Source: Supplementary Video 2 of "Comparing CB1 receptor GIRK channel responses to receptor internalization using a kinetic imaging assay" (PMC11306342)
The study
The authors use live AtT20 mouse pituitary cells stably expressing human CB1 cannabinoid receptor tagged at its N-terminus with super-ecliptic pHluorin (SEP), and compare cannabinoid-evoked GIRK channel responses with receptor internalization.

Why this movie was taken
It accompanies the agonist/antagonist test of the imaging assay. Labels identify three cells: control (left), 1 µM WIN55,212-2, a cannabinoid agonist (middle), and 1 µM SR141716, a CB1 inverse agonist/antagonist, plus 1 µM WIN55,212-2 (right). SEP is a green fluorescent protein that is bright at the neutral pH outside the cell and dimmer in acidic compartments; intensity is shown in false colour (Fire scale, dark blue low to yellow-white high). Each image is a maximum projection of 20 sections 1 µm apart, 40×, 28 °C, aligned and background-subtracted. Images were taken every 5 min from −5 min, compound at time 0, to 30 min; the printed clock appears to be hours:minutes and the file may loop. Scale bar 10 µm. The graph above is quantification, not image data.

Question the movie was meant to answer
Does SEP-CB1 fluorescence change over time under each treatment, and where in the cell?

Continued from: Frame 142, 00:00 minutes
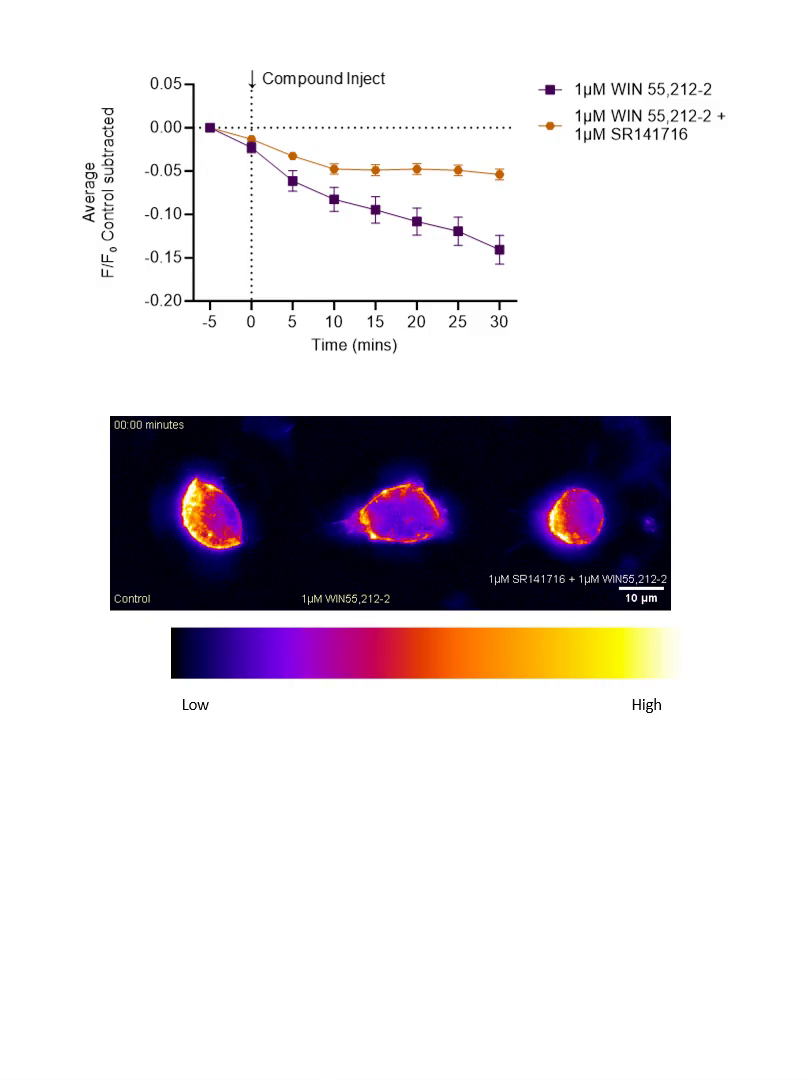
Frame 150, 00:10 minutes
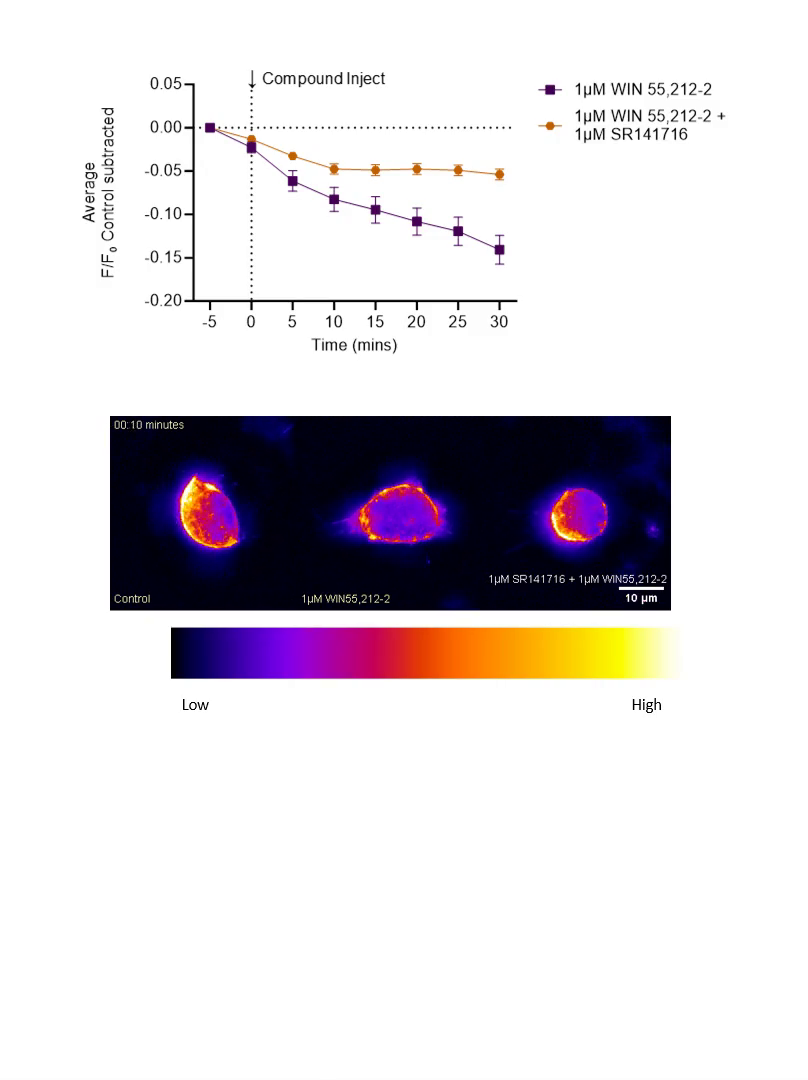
WIN55,212-2 is probably starting to drive CB1 endocytosis in this replay of the first ten minutes, but the pictured cells do not yet separate from one another. The agonist-treated cell keeps a continuous rim at 5 minutes, although its lower edge is already dimmer. By 10 that edge is more beaded and the upper membrane more domed, while the taper persists and the centre does not brighten. Each of the three cells, the control included, loses about 6% of its total signal from time 0, so movement or focus accounts for a change of this size as well as uptake does.

The averages do separate, already by 5 minutes when the error bars no longer overlap. They fall by about 0.06 with WIN and 0.035 with the combination in these ten minutes, so blockade looks partial this early. Afterwards WIN loses about another 0.06 and the combination almost nothing. A constant leak through incomplete competition should keep removing receptor unless return balances it, so drift or a brief early response fits the combination better. If the drugs went on together, WIN could have reached some receptors before SR141716 did.

The SR141716 cell's receptor-rich membrane spreads along its lower edge, and the control keeps its bright flank.

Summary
SEP-CB1 reports receptor at the cell surface: agonist-bound CB1 is, in other work, phosphorylated, bound by β-arrestin and endocytosed, and SEP dims as endosomes acidify. The movie replays one 35-minute course, so the repeated bright rims are not recovery. At −5 and 0 minutes CB1 sits mainly at the plasma membrane of all three AtT20 cells, though the membrane already shifts and ruffles. After WIN55,212-2, the treated cell's rim dims, by about 12% at 15 minutes and 18% at 30, as its upper membrane rounds and its long taper draws in; the outline stays mostly complete. No bright internal pool forms, probably because internalized receptors dim. The averages reach about −0.095 at 15 minutes and −0.14 at 30 with WIN, without a plateau; with SR141716 they level near −0.05 from 10 minutes. SR141716 therefore probably limits agonist-driven endocytosis. The control keeps its receptor-rich flank and loses about 3% of its signal. The SR141716 cell moves and reshapes, but also loses about 12%, as much as the WIN cell.

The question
The movie answers partly. The WIN cell's total SEP-CB1 signal falls about 11%, against 3% in the control. The loss is at the membrane: the lower edge dims mostly within 5 minutes of addition, the side between the top and the taper loses about 40% by 30 minutes, and the domed top changes least. The centre is flat to 20 minutes, then about a tenth brighter at 25–30. One central patch was there before treatment; newer signal near the taper base could be endosomes or projected membrane. The SR141716 cell dims as much as the WIN cell, partly before drug action and while its bright membrane moves between lower edge and flank. The pictured cells thus do not show protection, which rests on the averages. In the study's other movie, a cell given 10 µM WIN loses about half its signal by 30 minutes and its control about 2%, so the assay can show a far larger response than this one.

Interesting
First, surface CB1 is strongly one-sided in the control and SR141716 cells before treatment. This could reflect folded membrane, a tilted cell or true receptor clustering. I am confident of the asymmetry, not its cause. It matters because a steep flank that tilts can dim in a maximum projection without losing receptor; a membrane dye imaged in three dimensions would separate these.

Second, compact receptor patches wax and wane at fixed sites without needing drug: the control's patch beside its tip more than doubles by 10 minutes and is back to its starting size by 30, and the WIN cell's lower corner is bright from the start and fluctuates as it dims. Ruffles or folds are likely, with moderate confidence. Faster imaging with membrane, actin and clathrin markers would test this.

Third, both treated averages dip before drug can act, and the combination stops falling at 10 minutes. Drift, or WIN reaching some receptors before SR141716, could explain the combination's early loss; I am unsure which. SR141716 alone, longer antagonist pre-incubation and vehicle additions would help. Ammonium chloride, which neutralizes endosomes, could reveal whether the lost signal is truly internalized receptor.

